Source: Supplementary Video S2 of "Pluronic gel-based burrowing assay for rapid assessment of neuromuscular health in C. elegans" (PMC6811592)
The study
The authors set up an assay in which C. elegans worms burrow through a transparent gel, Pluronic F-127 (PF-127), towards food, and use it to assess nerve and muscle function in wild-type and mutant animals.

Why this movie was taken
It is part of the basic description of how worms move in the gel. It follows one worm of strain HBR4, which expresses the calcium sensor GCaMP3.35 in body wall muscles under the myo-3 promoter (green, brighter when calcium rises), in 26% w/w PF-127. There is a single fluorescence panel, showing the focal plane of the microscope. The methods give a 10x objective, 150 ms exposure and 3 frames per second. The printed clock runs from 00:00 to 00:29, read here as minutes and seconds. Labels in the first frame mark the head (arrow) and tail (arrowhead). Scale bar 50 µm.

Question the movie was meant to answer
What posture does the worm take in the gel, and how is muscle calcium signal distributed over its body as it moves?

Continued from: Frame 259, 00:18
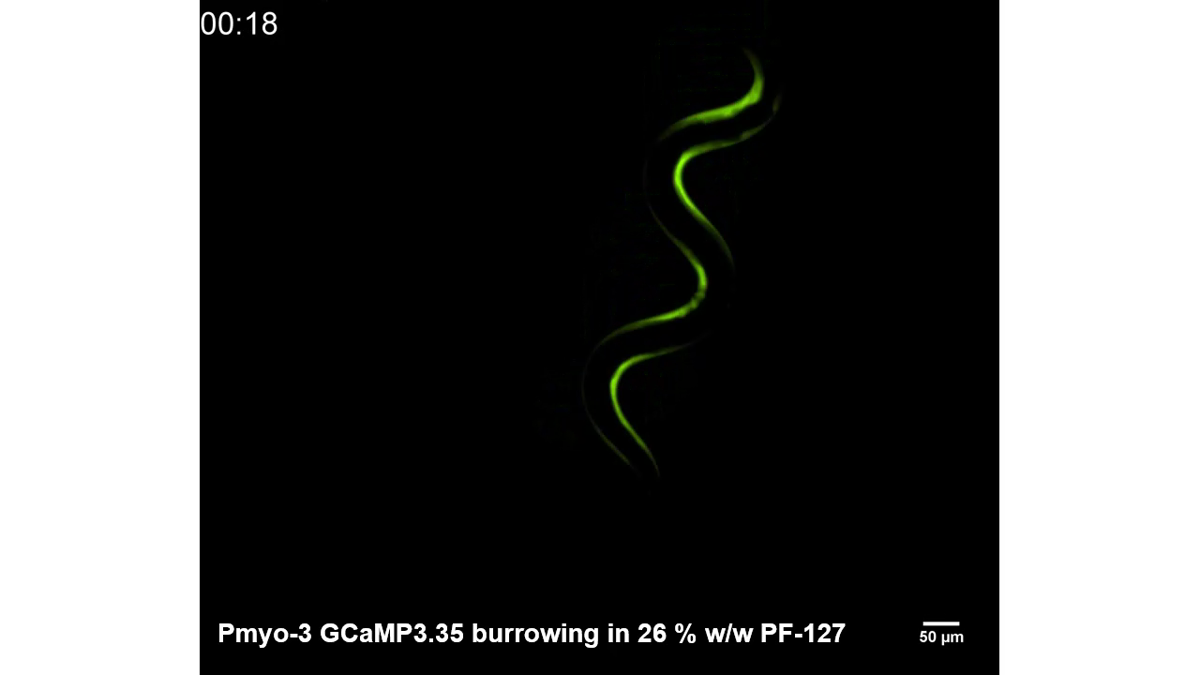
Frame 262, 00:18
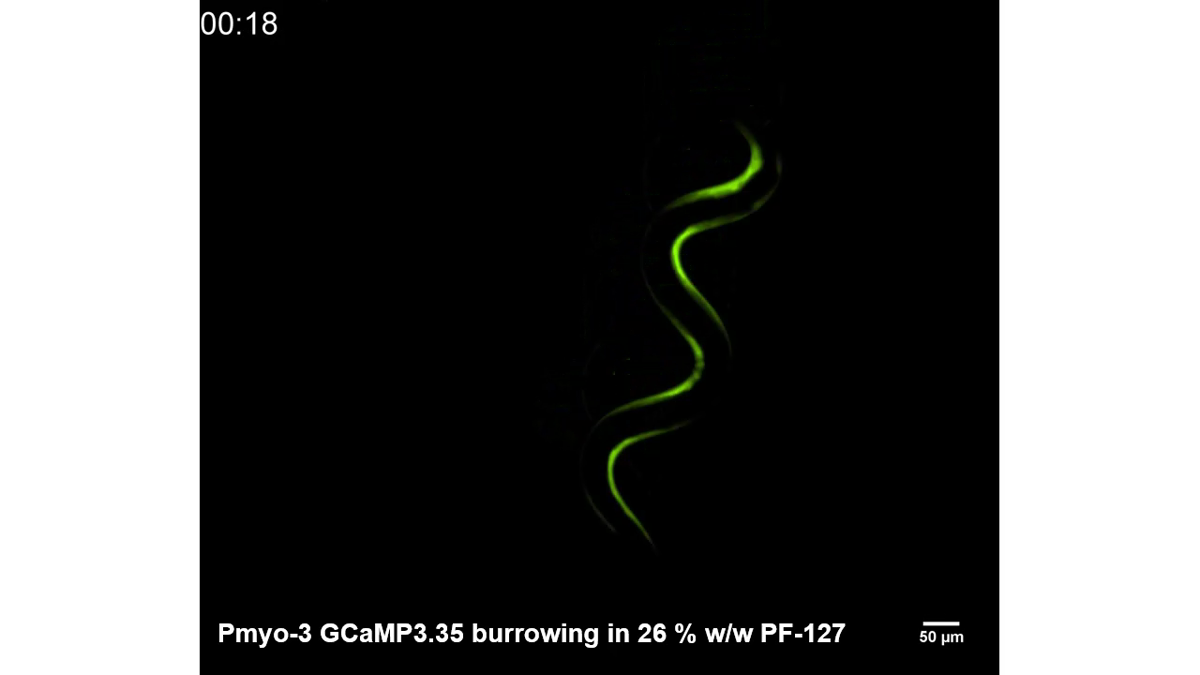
The worm is still creeping forward through the same set of bends, with no new head switch. The whole body shifts tailward by about 105 µm within the same clock second and keeps its shape, with the bend spacing essentially unchanged. This is almost certainly a second step of the stage recentring seen in the last note, not backing up or the gel giving way.

Measured against its own bends, the body moves only about 10 µm. The head gains slightly on the fifth bend, and the notched muscle stretch slides a similar distance headward into the apex of the fourth, staying bright. Because body and notch move together through a fixed bend, this weakly supports the threading picture. GCaMP3.35 remains strongest along the concave muscle of every visible bend, so the alternating contraction pattern persists over this short interval. The outer strip near the rear becomes fainter, but focus could explain that as easily as falling calcium.

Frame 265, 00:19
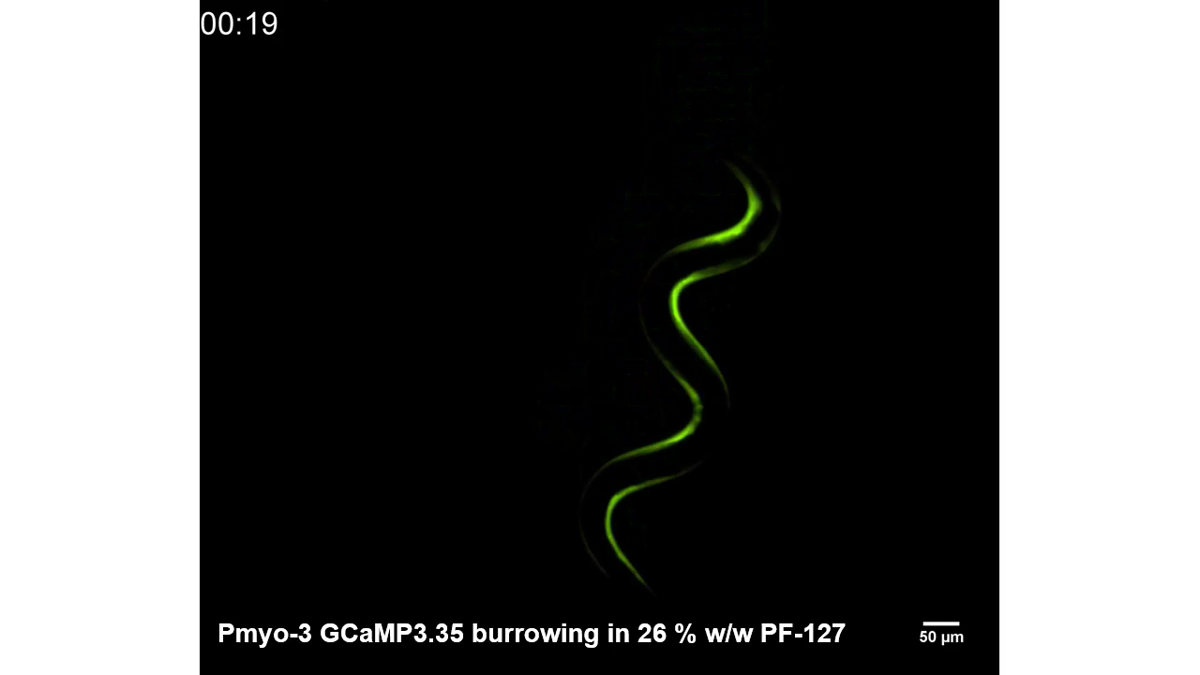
The worm keeps threading forward in the sixth bend, and the contraction peak is passing from one stretch of muscle to the next. All the older bends shift tailward together by about 70 µm with nearly unchanged spacing, most simply a third step of stage recentring, so only movement relative to the bends is informative. On that measure, the head gains roughly 10–15 µm on the fifth bend and curls a little further.

In the fourth bend, the notched stretch moves into the apex. It and the muscle just headward dim, while the strongest GCaMP3.35 signal now lies behind the notch. Muscle leaving the fifth bend headward also fades. Both fit calcium falling in muscle the wave has passed while cells further tailward stay active, although stretching could dilute the sensor.

The outer head muscle remains a faint outline, and the tip has not reversed, so no new switch has begun.

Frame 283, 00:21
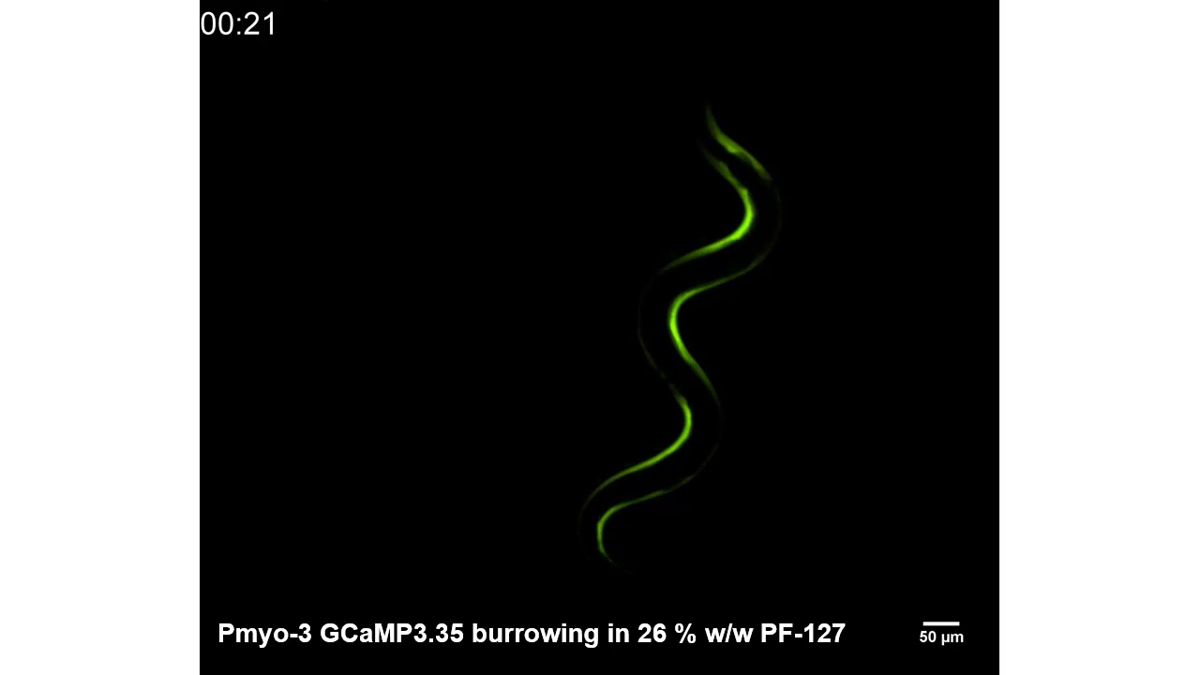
The worm is switching its head again, starting a seventh bend. From late 00:19, GCaMP3.35 brightens steadily in the outer head muscle that was only a faint outline. The head uncurls and extends roughly 80 µm, and by 00:21 its tip turns toward the newly lit side. The opposite neck strip thins and dims but stays visible, so excitation is probably rising on one side before the other fully relaxes. The outer muscle lights about 4 s after it did in the previous switch, the third half-cycle in a row of about 4 s.

In the fourth bend, the notched stretch moves headward out of the apex and fades to dim fragments, while smoother muscle behind it stays bright. If it is the same tissue that dimmed near 00:11, it has completed a second rise and fall about 9–10 s later, close to the head's own cycle, as expected if the body follows the head's rhythm.

All the older bends drift tailward by about 10–20 µm, which suggests slight gel slip unless the stage also moved a little.

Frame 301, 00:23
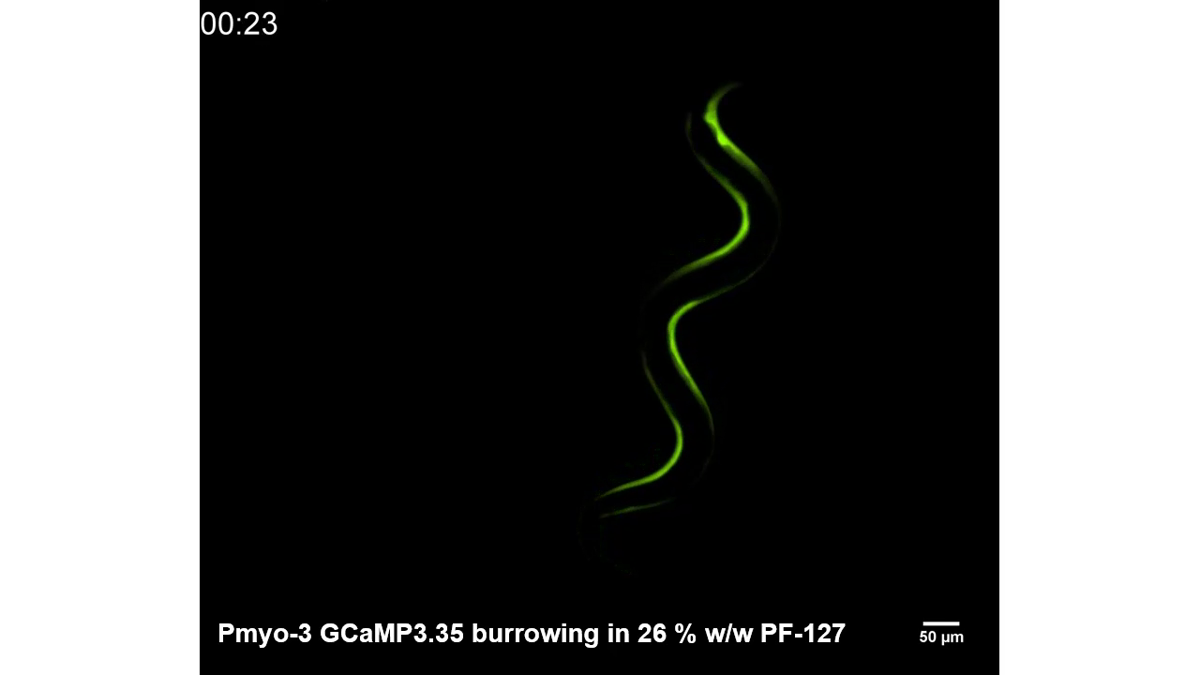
The worm has turned its last head reversal into a seventh bend, with excitation now concentrated in the inner head muscle. The head extends roughly 50 µm and curls steadily round. GCaMP3.35 intensifies there into two bright knots, while the opposite neck strip fades to a faint outline. Similar paired knots on this flank entered the fifth bend near 00:16; if they are the same tissue, these head cells have been recruited again about 6–7 s later, within a body that has moved on.

The bends are spreading apart slightly. The sixth bend drifts tailward only about 10 µm, the fifth about 20 µm and the fourth about 25 µm. Their spacing widens by about 15 µm in all, so stage movement alone cannot explain this; rear footholds may yield more, or the bends may lengthen as they travel back.

In the fourth bend, muscle leaving the apex headward remains dimmer than muscle inside it, again fitting relaxation behind the wave. The rear bend's bright strip nearly disappears, through falling calcium, forward travel or defocus.

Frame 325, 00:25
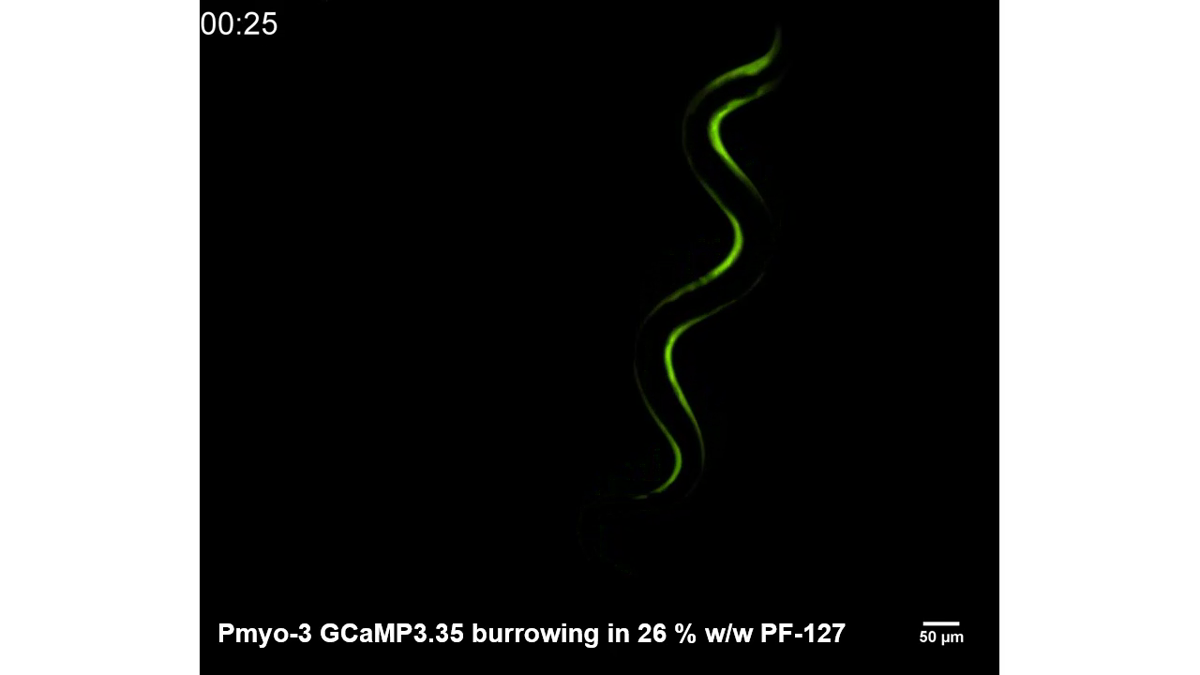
The worm has switched its head again and is starting an eighth bend, but later than the recent rhythm predicted. GCaMP3.35 rises in the outer head muscle from late 00:24, about 5 s after the previous onset against about 4 s for the three half-cycles before, so the rhythm is irregular rather than settled. By 00:25 the tip turns toward that side, having gained roughly 95 µm on the older bends. The paired knots on the opposite flank slide headward through the seventh bend and dim to a broken strip, while smoother muscle behind them stays bright at the apex. Calcium is probably falling in those cells as the wave passes, with stretch adding to the dimming.

A notched stretch now enters the sixth bend from behind and brightens. If it is the tissue that entered the fourth bend near 00:17, on this same flank, it is being recruited again after about 8–9 s, close to two head half-cycles.

All four bends drift tailward by similar amounts, about 25–30 µm. This weakens the earlier suggestion that rear footholds yield more, and fits either uniform slip or a small stage shift.

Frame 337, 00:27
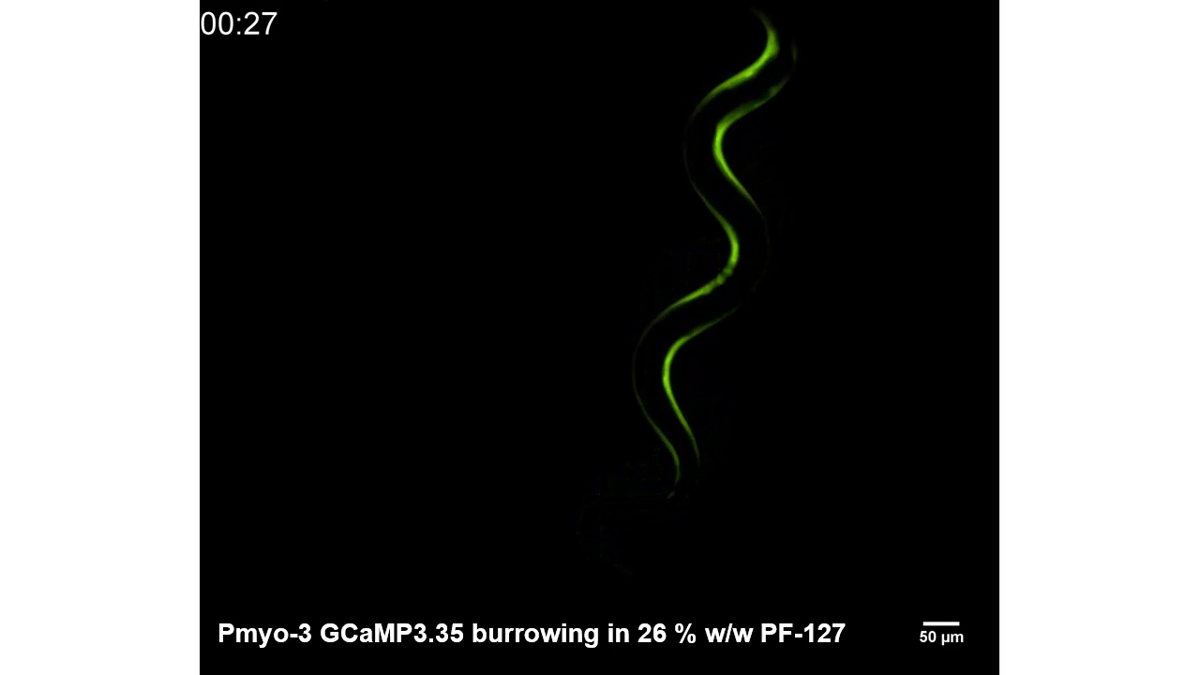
The worm is turning its latest head switch into a full eighth bend, and no new reversal has begun. The head gains roughly 35 µm and curls toward the side lit at 00:25. There, GCaMP3.35 concentrates at the forming apex while the band lengthens tailward. The opposite neck strip persists only as faint patches, fitting excitation recruiting muscle along one flank as the other relaxes.

In the sixth bend, the notched stretch slides roughly 40 µm nearer the apex, and the once dimmer muscle behind it brightens before reaching the curve's inside. Excitation may therefore begin as this muscle approaches the bend, although focus could contribute.

The fourth bend's inner strip fades and its visible end moves about 50 µm headward. This tapering rear is probably being pulled through as the wave runs off it, but falling calcium and defocus remain possible. The fifth to seventh bends drift about 15–30 µm tailward, so the head's gain includes some slip unless the stage also moved.

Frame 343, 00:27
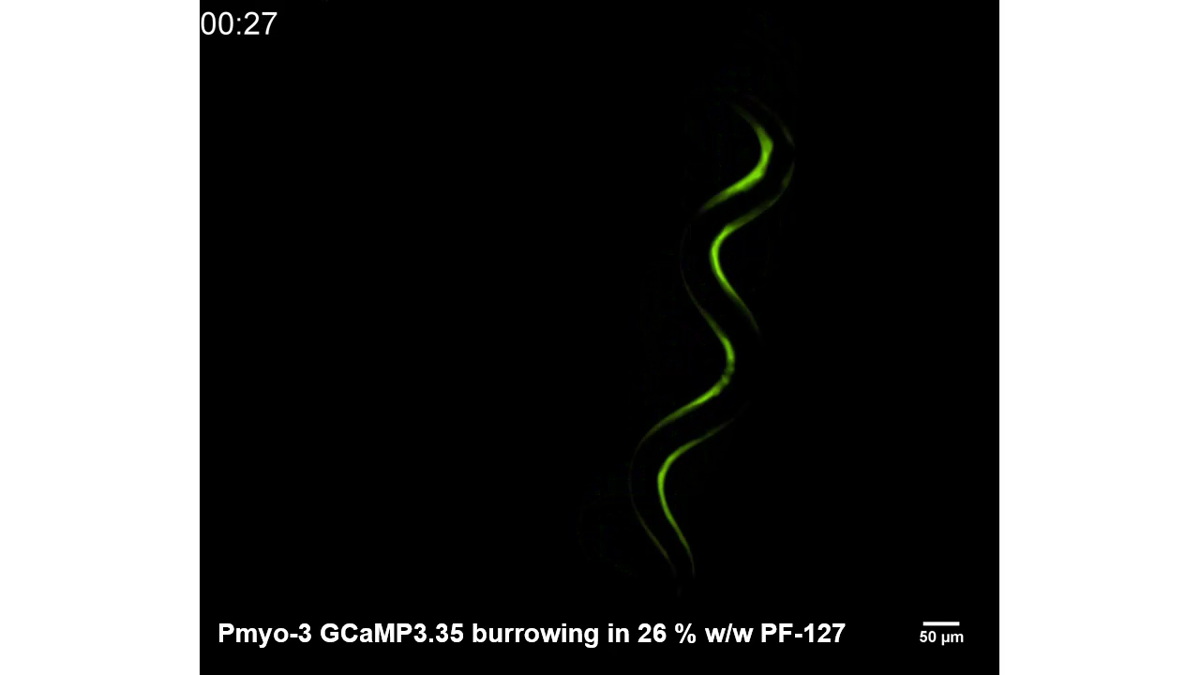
The worm is still building its eighth bend and creeping forward, with no new head reversal. The fifth to eighth bends all shift tailward by about 150 µm within one clock second, with nearly the same spacing, so this is almost certainly another stage recentring rather than retreat or gel slip. Some of the drift in the last note may also have been the stage.

Measured against its own bends, the worm advances only about 10–20 µm. The head curls slightly further round, and the notched stretch edges a few micrometres toward the sixth bend's apex. GCaMP3.35 stays high along the concave muscle of each visible bend and low opposite it, so alternating excitation persists. The outer head muscle remains a faint outline, giving no sign of the next switch.

At the rear, the last trace of the fourth bend's inner strip dims further. Calcium may be falling there as the wave runs off, but defocus would look the same.

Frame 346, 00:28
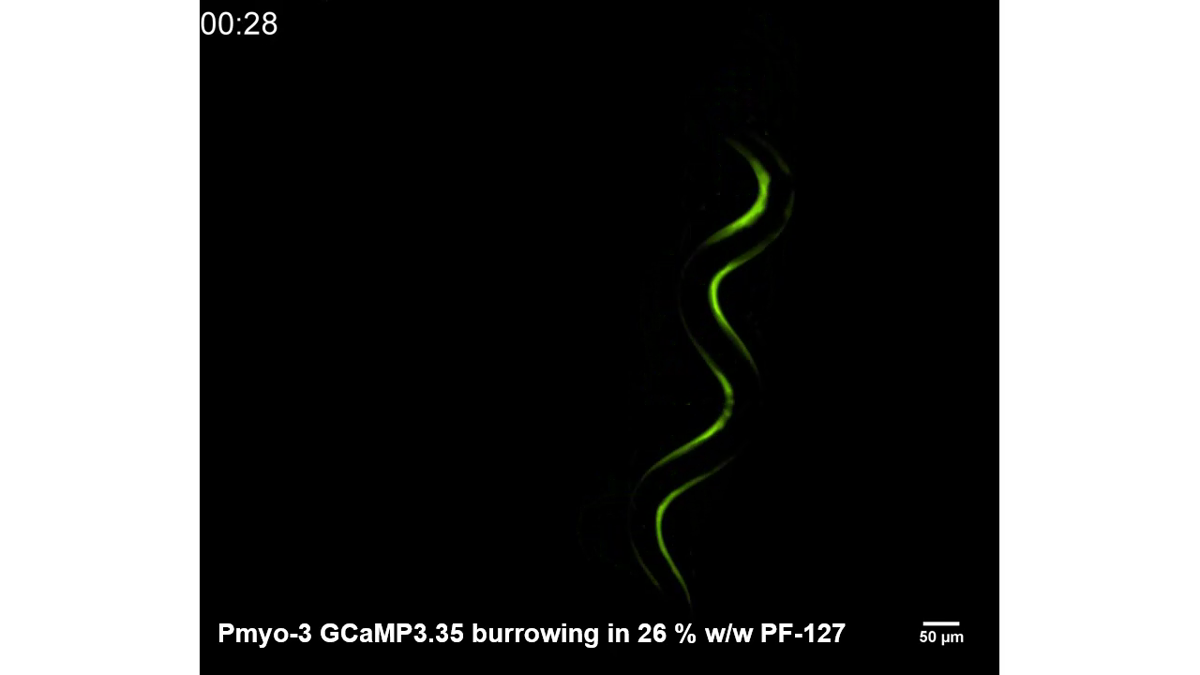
The worm keeps threading slowly forward through its eighth bend, while the contraction peak in the sixth bend moves on to muscle further tailward. All the visible bends shift tailward by about 50 µm with nearly unchanged spacing, most simply another stage step. Relative to them, the head gains only about 5–10 µm and curls slightly more.

The notched stretch creeps a similar distance headward into the sixth bend's apex and dims there, leaving the strongest GCaMP3.35 signal just behind it. The same stretch probably did this in the fourth bend near 00:19, about 9 s earlier. Calcium probably falls as the wave passes, although stretching or focus could add to the dimming.

The outer head muscle remains a faint outline. It last lit late in 00:24, little more than 3 s ago, and half-cycles have ranged from about 4 to 6 s, so no switch is overdue. The rear strip shortens slightly, through travel, relaxation or defocus.

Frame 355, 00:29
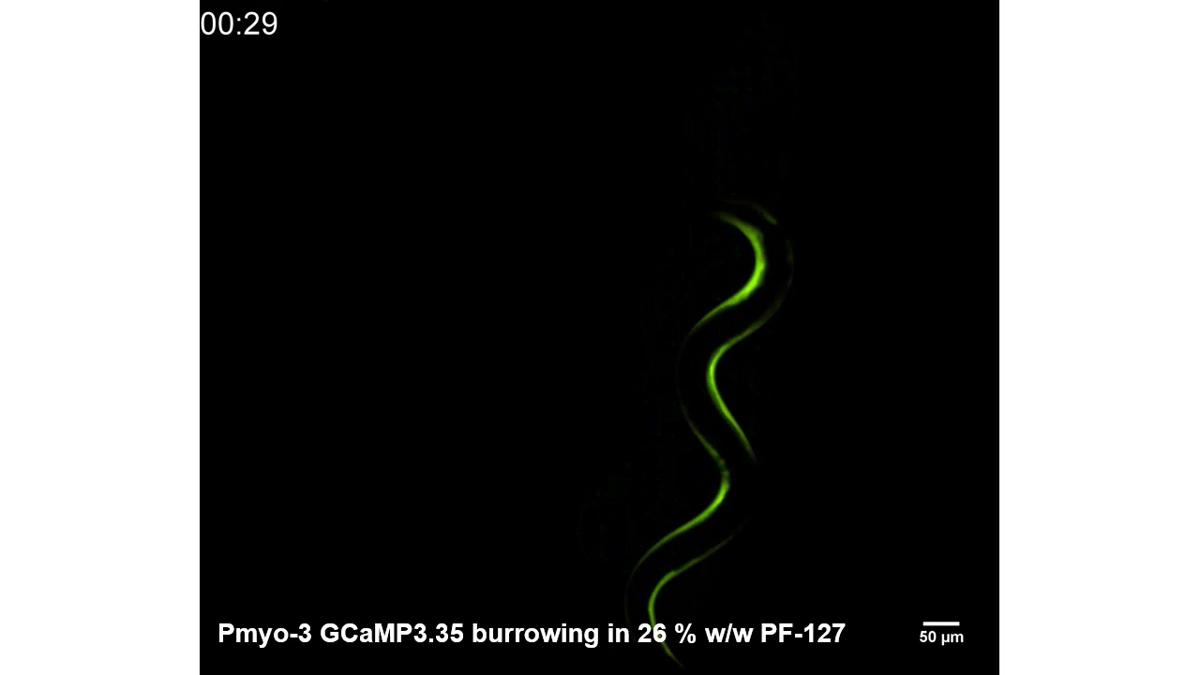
The worm is still deepening its eighth bend as its body threads through the older ones, and it has not yet reversed its head. The fifth to seventh bends shift tailward together by about 110–120 µm, so most of this is again probably stage recentring. Relative to them, the head gains roughly 10–15 µm and curls further round. GCaMP3.35 stays high in its inner muscle, while most of the opposite neck strip fades, as expected if that side is relaxing.

In the sixth bend, the notched stretch slides about 20–30 µm headward, begins to leave the apex and dims to small fragments. Smoother muscle behind it stays bright, repeating the fourth bend's sequence near 00:21 and supporting calcium falling once the wave passes, with stretch contributing.

A short outer patch near the head tip becomes slightly clearer. About 4.5 s have passed since the last onset, within the 4–6 s range, so this could precede a switch, but refocusing could explain it.

